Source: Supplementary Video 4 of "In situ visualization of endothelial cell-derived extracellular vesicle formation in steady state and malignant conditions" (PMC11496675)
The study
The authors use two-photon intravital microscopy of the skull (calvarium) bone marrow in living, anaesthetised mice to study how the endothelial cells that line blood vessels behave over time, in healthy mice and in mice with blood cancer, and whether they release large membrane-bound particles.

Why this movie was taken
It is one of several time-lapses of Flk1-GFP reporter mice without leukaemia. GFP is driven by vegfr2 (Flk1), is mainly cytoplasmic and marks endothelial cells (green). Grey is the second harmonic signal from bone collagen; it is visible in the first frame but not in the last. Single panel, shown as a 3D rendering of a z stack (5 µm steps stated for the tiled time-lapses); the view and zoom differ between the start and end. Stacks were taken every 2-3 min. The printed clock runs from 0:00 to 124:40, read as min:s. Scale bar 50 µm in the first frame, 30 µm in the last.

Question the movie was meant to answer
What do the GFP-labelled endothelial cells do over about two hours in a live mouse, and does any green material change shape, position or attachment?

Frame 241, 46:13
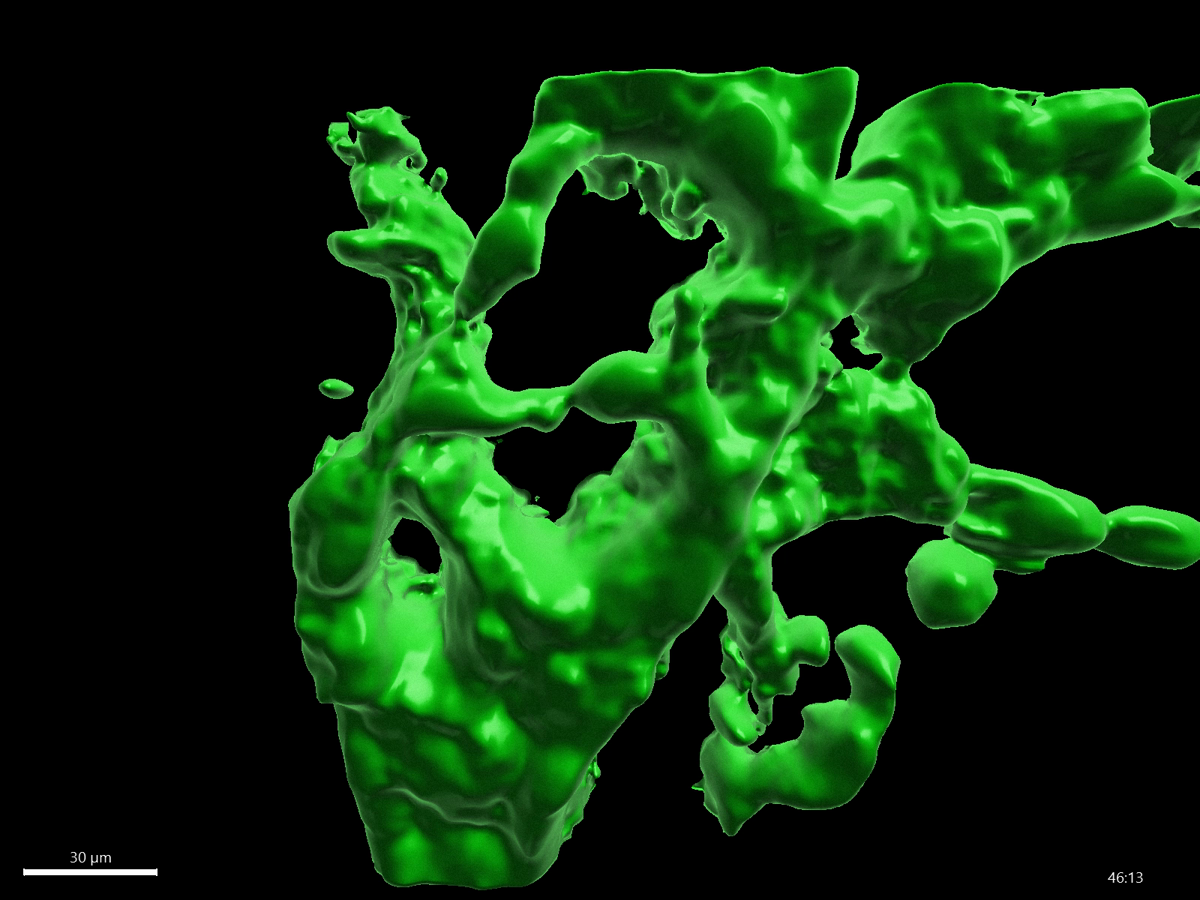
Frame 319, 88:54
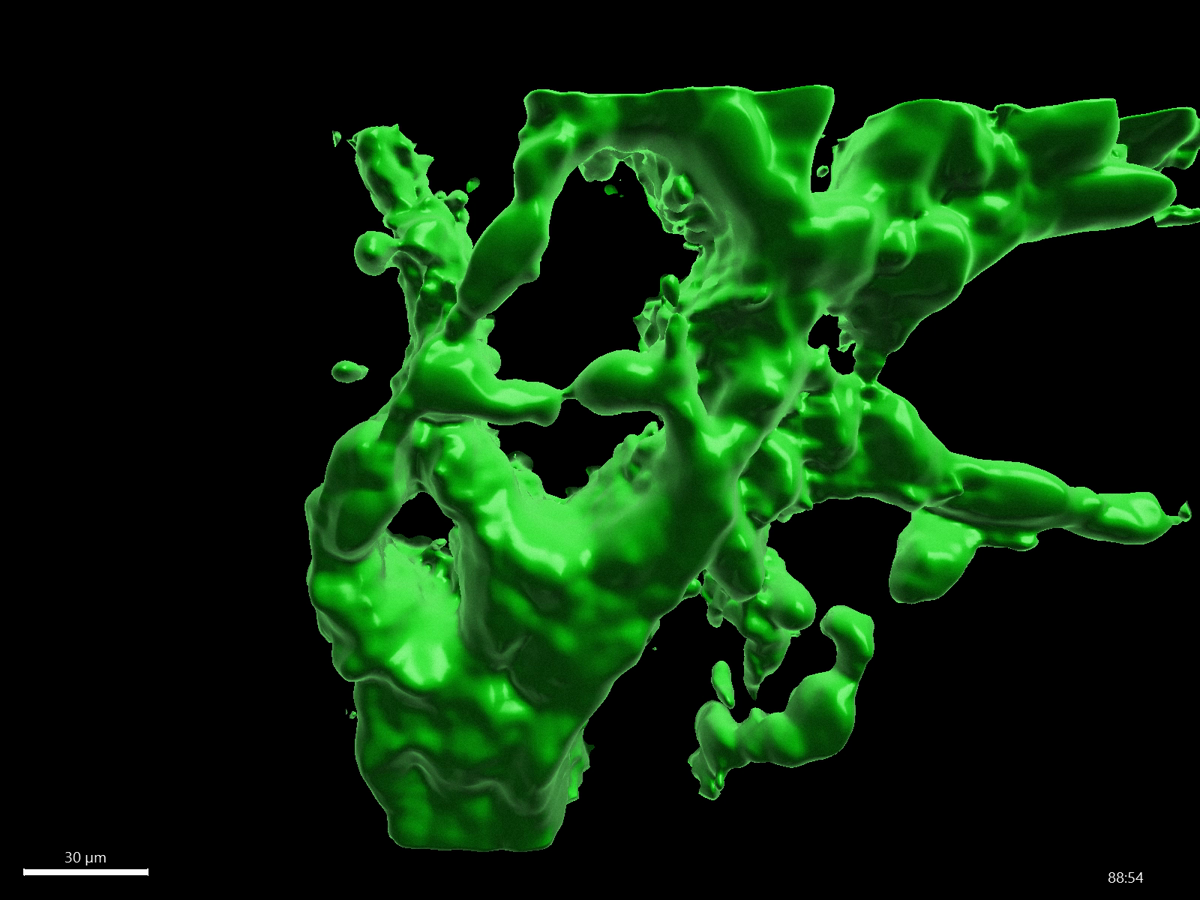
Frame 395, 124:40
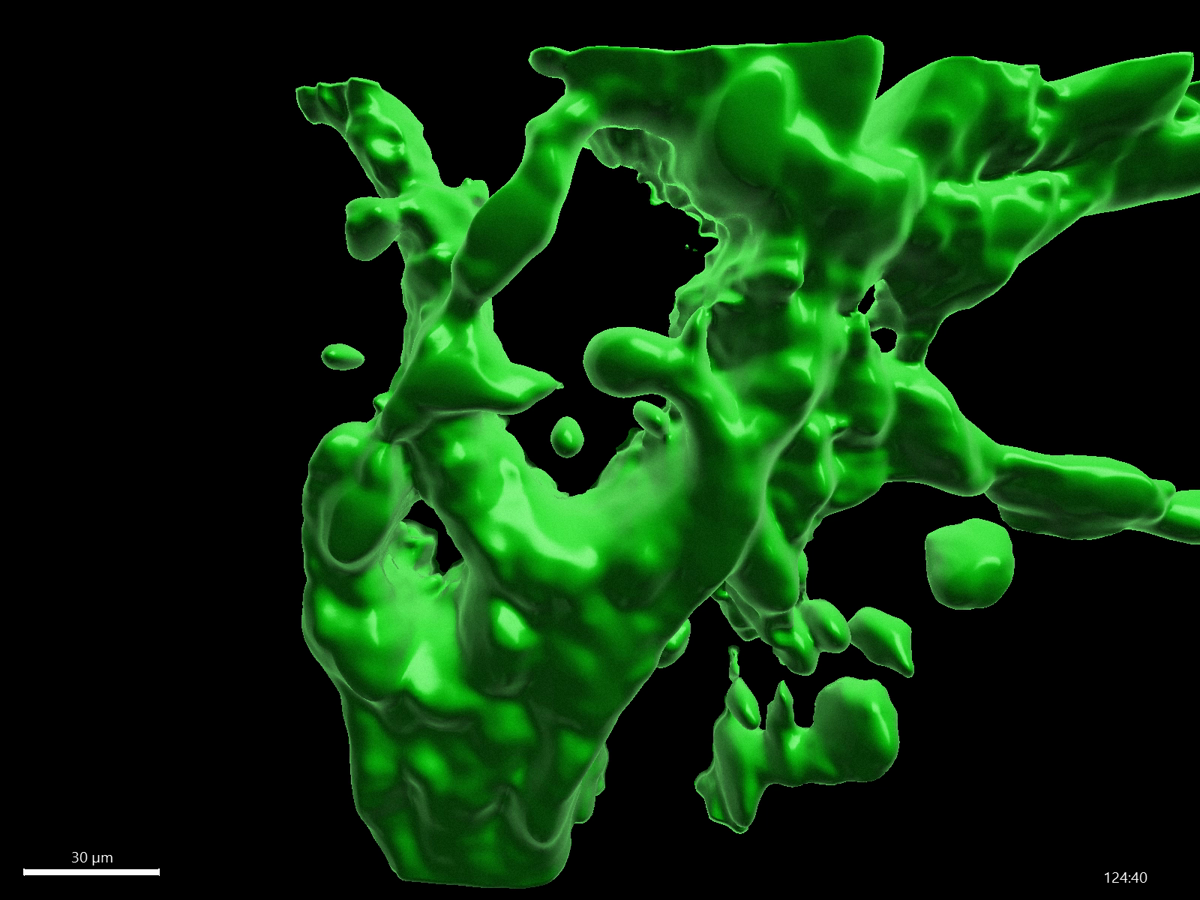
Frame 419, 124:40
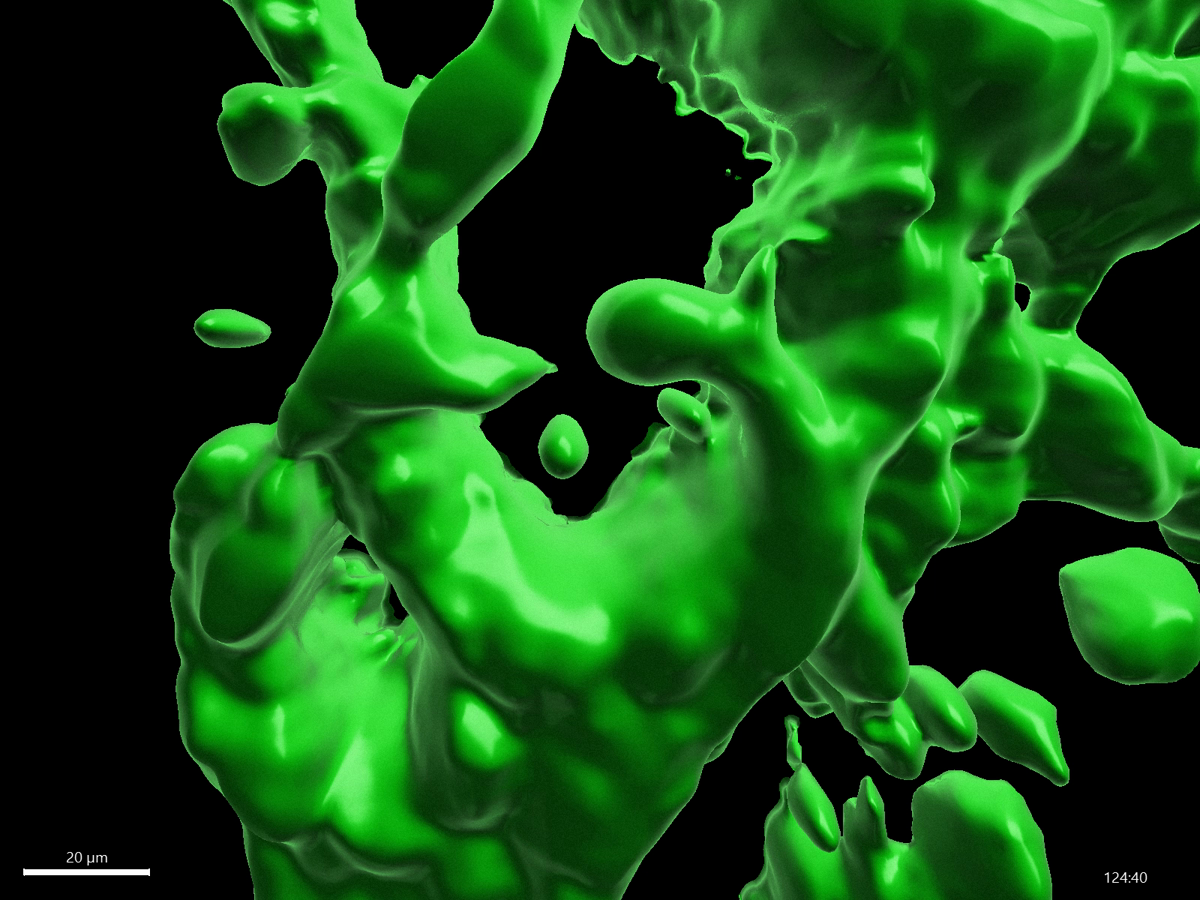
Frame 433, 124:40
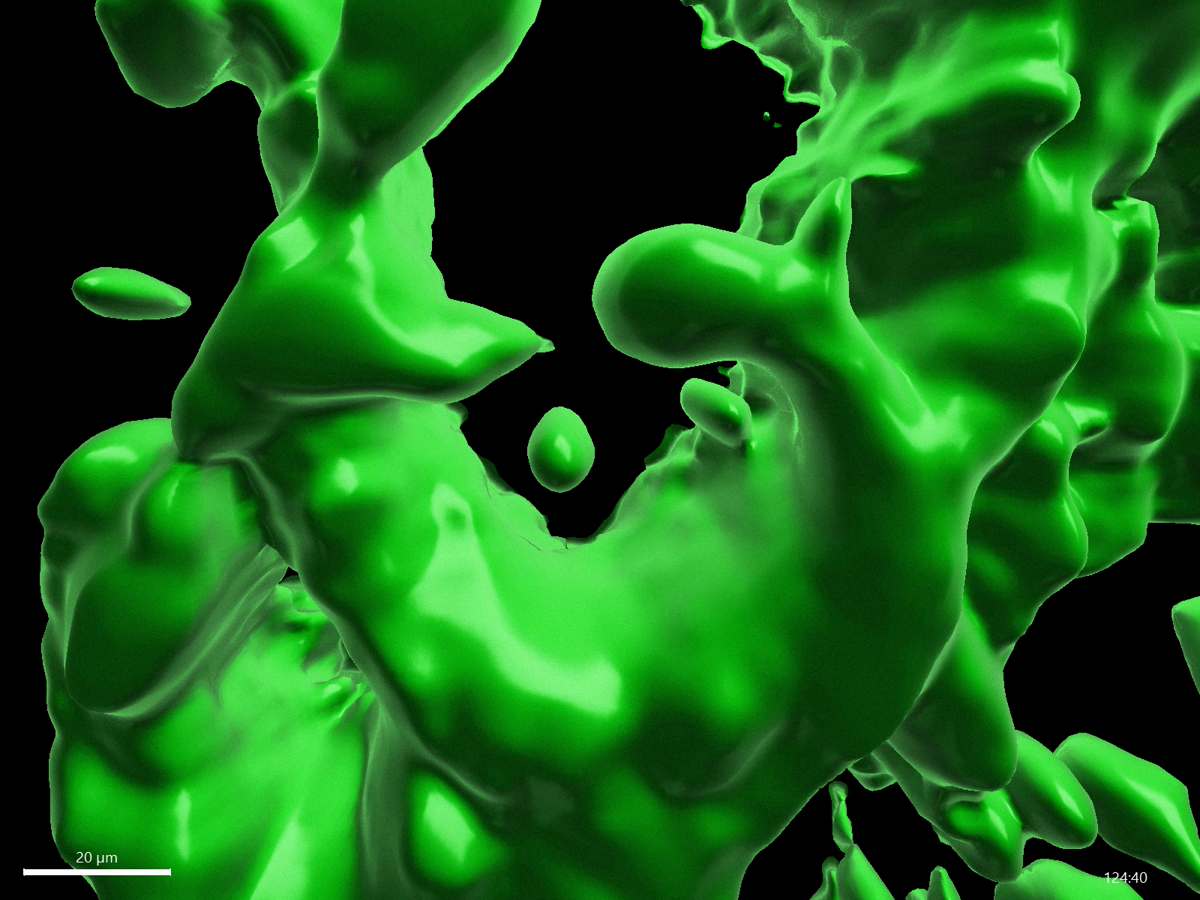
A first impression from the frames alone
The fingertip becomes a separate ball, seems to enlarge, then vanishes within one stack interval. Seen: the tip stands apart at about 80 and 89 min, swells on a thin neck at 99:18 and is a separate ball from 102:02. It grows in outline from about 7 to 10 µm and is missing at 116:16. Inference: it could be swept into flow, engulfed, ruptured with loss of cytosolic GFP, moved out of the volume or drawn back into the cell. Its fate differs from that of the nearby droplet, which stays, so release may have more than one outcome.

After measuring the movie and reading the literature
Swelling fingertip ball, then missing: release not shown
In one healthy-mouse movie a fingertip of a blood-vessel cell is drawn as a separate ball that grows for five image stacks and is then missing from the last four, but because it is a thresholded 3D drawing in which the same tip had already parted, vanished and come back, the movie does not show whether the ball was released, destroyed or never free.

The decisive test cannot be run here: the green volume at 113-118 min is available only as a thresholded surface. So release, rupture, uptake and retraction are untested, and what follows concerns one event in one movie.

The sequence is there. A finger tip becomes a bulb on a neck, is drawn as a separate ball in five of five stacks from 102:02, enlarges from about 7 to 11 µm, and is absent from 116:16 in all four remaining stacks. Zoom and lateral drift do not explain it, and the neighbouring droplet does not grow.

The first reader missed what happened before. Both earlier separations reversed: the tip rejoined the finger after 80 and after 89 min. It was also missing at about 98 min, just after a wholly black stack, and came back. The rendering opens and closes gaps elsewhere: the bridge is unconnected in nine of 44 non-blank stacks, and the droplet is rejoined to it at 354 and 364, the same stacks in which a small speck disappears. During the ball phase the lower pole keeps its place and tapers toward the finger. Together these make a dim, undrawn neck likely, and release unproven.

Several measurements go the other way. The gap did not close in any of the five ball stacks, even when the droplet was rejoined; growth was steady; absence lasted to the end; no shrinking stage was seen; and the stack at the loss was not dimmer overall by drawn area. So flicker alone is not enough, and I withdrew my first label of artefact. I also dropped an argument that the finger lies along the poorly resolved depth axis, because the angle test was inconclusive.

My best reading, about 55%, is an attached bulb that truly changed and then retracted, dimmed or moved in depth. True release (15%), rupture (10%), concealment by the wall (10%), uptake (5%) and rendering error (5%) remain.

The authors use this field in Fig. 1g(ii) for the droplet and crop the finger out. Supplementary Fig. 5 shows four other EV formations in which I do not recognise the EV at its site by the last time point, so loss of an endothelial EV from view is already illustrated. Zebrafish endothelial blebs that grow and then retract or persist are published (PMC7603353). None of five other movies repeats the sequence. What is left is a single, ambiguous time course, useful mainly as a caution about reading detachment from a rendered surface.

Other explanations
Exclusive shares of the remaining 45%, all judgement.
True release, then carried or moved away, 15%: fits abrupt lasting absence and the source's own EVs leaving their site; against, the lower pole was still for five stacks (about 14 min). No displaced ball recognised later, weak because flow would clear it within an interval.
Rupture with loss of soluble GFP, 10%: fits swelling then sudden loss; the paper says lysis would lose cytoplasmic GFP. No debris or death marker to test it.
Hidden by, or merged with, the ragged wall behind, 10%: the ball overlaps that wall in projection throughout, and the wall outline changes at 369. The unthresholded view shows no discrete ball but is from 124:40 only.
Engulfment, 5%: no phagocyte label.
Rendering error with no object, 5%: unlikely, as tip and ball are followed across successive stacks and the ball in five.

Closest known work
PMC11496675 (source; passages and Fig. 1, Supp. Figs 4-5 opened): nearest. Same reporter, blebbing, large EVs (about 3.5 µm), and EVs not seen at their site at later end points; differs in that the body drawn here is 7-11 µm, is followed stack by stack and enlarges before its loss.
PMC7603353 (passages opened): blebs of Marcksl1-overexpressing zebrafish endothelium grow, then retract (52/100) or persist (27/100); same: more than one outcome for endothelial blebs; differs: fish, overexpression, attached blebs.
PMC10023159 (passages opened): worm neuron exophers stay joined by a thin thread, then are released, engulfed and broken up; same: tethered large body later lost; differs: neurons, break-up seen.
PMC8384253 (listing only, not opened): endogenous cardiovascular EVs in zebrafish.
Left as new: only the one stack-by-stack course of enlargement then absence, of unknown cause.

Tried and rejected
Camera zoom as cause of growth: rejected (constant scale bar; droplet not growing). Lateral drift as cause of loss: rejected (0-4 px). Whole-stack dimming at 369: not supported (area rose); local dimming untested. Tip loss as companion of bridge breaks: both occur at 333 and from 369, but the finger is present at the other four breaks (167, 173, 183, 255), so rejected as a rule. Finger-along-depth argument: dropped, since streak angles vary 19-33 degrees and the surface test failed. My first label 'artefact': withdrawn, because steady growth, a gap in 5 of 5 stacks and absence in 4 of 4 are not reproduced by the flicker controls. Final unthresholded view: no discrete ball recognised, not a test at 116 min.

